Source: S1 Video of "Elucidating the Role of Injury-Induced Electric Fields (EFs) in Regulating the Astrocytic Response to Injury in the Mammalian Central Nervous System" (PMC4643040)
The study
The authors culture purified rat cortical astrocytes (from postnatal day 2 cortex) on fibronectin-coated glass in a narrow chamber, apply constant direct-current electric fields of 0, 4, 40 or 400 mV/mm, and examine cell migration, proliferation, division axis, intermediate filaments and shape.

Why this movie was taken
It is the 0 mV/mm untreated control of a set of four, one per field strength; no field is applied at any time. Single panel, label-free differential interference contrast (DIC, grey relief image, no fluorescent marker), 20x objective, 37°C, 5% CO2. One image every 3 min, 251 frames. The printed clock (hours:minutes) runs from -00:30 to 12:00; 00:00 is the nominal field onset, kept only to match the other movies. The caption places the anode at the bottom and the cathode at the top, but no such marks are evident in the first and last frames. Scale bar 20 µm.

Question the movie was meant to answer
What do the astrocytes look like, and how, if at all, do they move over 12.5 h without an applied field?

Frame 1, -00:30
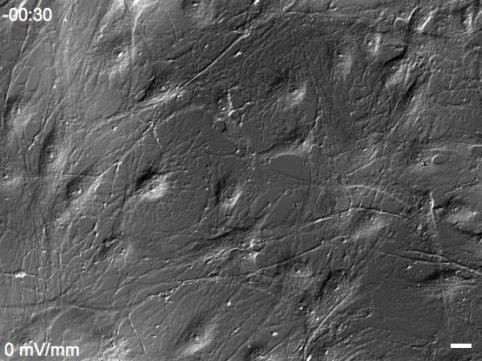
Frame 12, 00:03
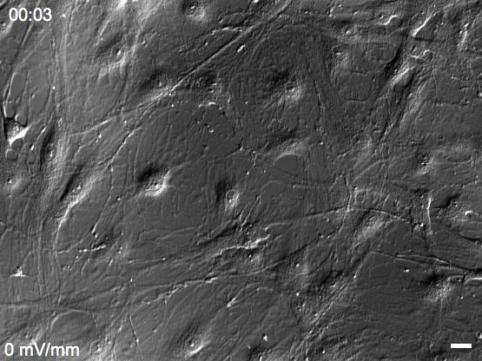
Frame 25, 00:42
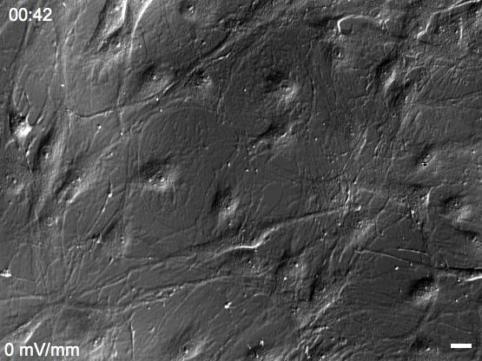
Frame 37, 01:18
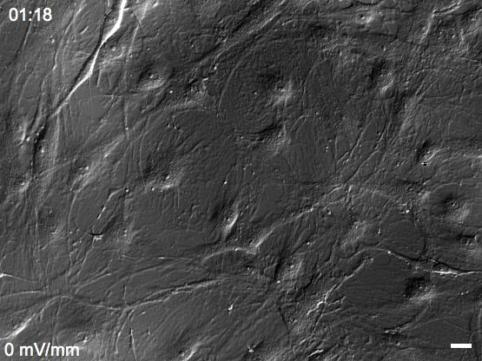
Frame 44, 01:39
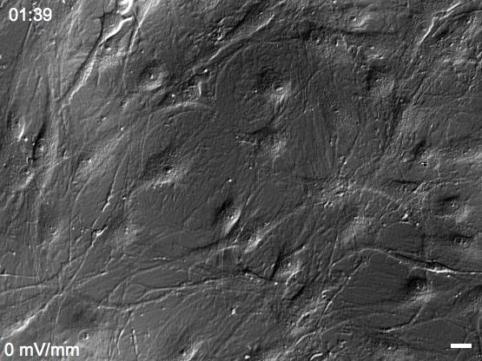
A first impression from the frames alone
Adjacent astrocytes stream in alternating opposite directions, with bands about one cell wide. Frames: the upper-central nucleus goes left, the central-left one goes right and the central one goes left, each for many hours, so the upper two pass each other. Stage drift cannot produce this. Established: swirls in confluent epithelia usually correlate motion across several cells. Inference: alternation from one cell row to the next suggests weak coupling, perhaps because these flat, overlapping glia crawl over or under each other. Chance opposition among a few persistent walkers is also possible.

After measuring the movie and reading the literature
One astrocyte opposes two neighbours; no lanes found
In one crowded field of rat brain astrocytes with no electric field, one cell crawls right for hours between two neighbours crawling left, but among the 21 to 23 cells tracked there is no detectable pattern of neighbours moving in opposite, or in matching, directions.

Untested first: whether this is a rule needs many unstimulated fields, and whether cells overlap needs depth imaging; neither is available. There is one 0 mV/mm movie.

Three of three named astrocytes move as the first reader said. From frame 1 to 171 the upper-central nucleus travels about 78 µm left, the central-left one 65 µm right and the central one 85 µm left and down. Common leftward motion, up to about 2.3 µm per hour, is too small to matter, and drift cannot push neighbours in opposite directions.

The rest fails. The upper two are only level at frame 171 and do not pass before it; the second and third start side by side. There are no bands. Of 21 nuclei over frames 50 to 150, one moves strongly right (41 µm; the next, about 12), and the cell to its right moves left and down. The motion map shows leftward flow above and below a single rightward patch. The alternation is one dissenting cell.

The reader's own test was neighbour velocity correlation. For 21-23 nuclei it was -0.145, -0.042, +0.114 and -0.121 in four overlapping windows, none distinguishable from shuffling velocities among cells. Twenty-two nuclei at 4 mV/mm gave +0.07, -0.02 and +0.01. Power is low: values within about 0.2 of zero cannot be excluded. Image patches correlate positively to 60 µm in all four movies and fall to about zero near 80-100 µm here; the value at 20 µm is partly window overlap.

Results that lean the other way: strong alternating triplets exceeded shuffles in two of four windows (p 0.008, 0.047), though this count was built around the seen pattern, uncorrected, and p was 0.19 over the full window. Patch correlation dips to -0.07 at 140 µm (transverse -0.10), and the 400 mV/mm movie shows a transverse dip of -0.17 at 120 µm. These appear only after subtracting the field mean, which itself forces some negative values; the raw curves never go negative. Local shear therefore keeps about 20%.

I favour persistent walkers without detectable neighbour coupling (about 75%). That cells crawl over each other is inference; thin edges seem to cross cell bodies, but DIC shows no depth.

The paper reports no directional migration at 0 mV/mm and plots paths in many directions, without examining neighbours. Known antiparallel streams, in endothelium on microgrooves, are 100-150 µm wide and essentially absent on flat substrates. What is left as new is only an underpowered null.

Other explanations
(a) Local shear or swirl spanning A-B-C/D: about 20%. For: transverse dip -0.10 at 140 px at 0 mV/mm and -0.17 at 120 px at 400 mV/mm; the triplet excess. Against: subtracting the field mean in a small field itself forces negative values; the raw curve stays >=0 in all four movies; transverse at 4 mV/mm never falls below -0.01. (b) True one-cell-wide antiparallel lanes: about 3%. Against: no negative nuclear neighbour correlation beyond shuffles, and D, to the right of B, moves left. For: triplet excess in 2 of 4 overlapping windows. (c) Stage drift causing the opposition: <1%, signs differ within the same frames; a common leftward drift remains possible. (d) Cells crawling over or under each other as the cause of weak coupling: untested. Thin edges appear to cross other cell bodies, but DIC here has no depth information.

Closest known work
PMC4643040 (source, opened): same cells, non-directional motion at 0 mV/mm; no neighbour analysis. Nearest outside paper, PMC9120158 (opened, passages): endothelial monolayers on microgrooves form periodic antiparallel streams about 100-150 µm wide, larger than a cell, needing junctions; essentially absent on flat substrate, where only local coordinated domains occur. Same: opposed motion in a confluent sheet. Differs: many cells per stream, imposed alignment. PMC7075903 (opened, passages): persistent uncoordinated motility plus elasticity gives correlations over ten or more epithelial cells; here no nuclear neighbour correlation was detected. PMC8907270 (opened; search words returned only references, not usable). PMC9630450 (abstract only): erratic migration of astrocyte progenitors. Left as new: only an underpowered null on neighbour coupling in astrocytes.

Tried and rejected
Drift as the cause of opposition. The black speck as a stage reference (fixed to the image; its tracker also slipped). Nuclear track V (jumps after frame 130) excluded; other tracks may slip locally (early D seed lagged and was replaced by a later seed; C unreliable after frame 180, correlation down to 0.70; early H and I seeds converged on one nucleus; 4 mV/mm tracks checked only on small overlays). Patch velocities mix points within one cell, so nuclei were used for the neighbour test. More than half of patches failed forward-backward and correlation checks and were dropped. Nuclei at 40 mV/mm looked too obscured to annotate; 400 mV/mm is field-driven. Literature searches found no paper measuring neighbour velocity correlation in confluent astrocytes.

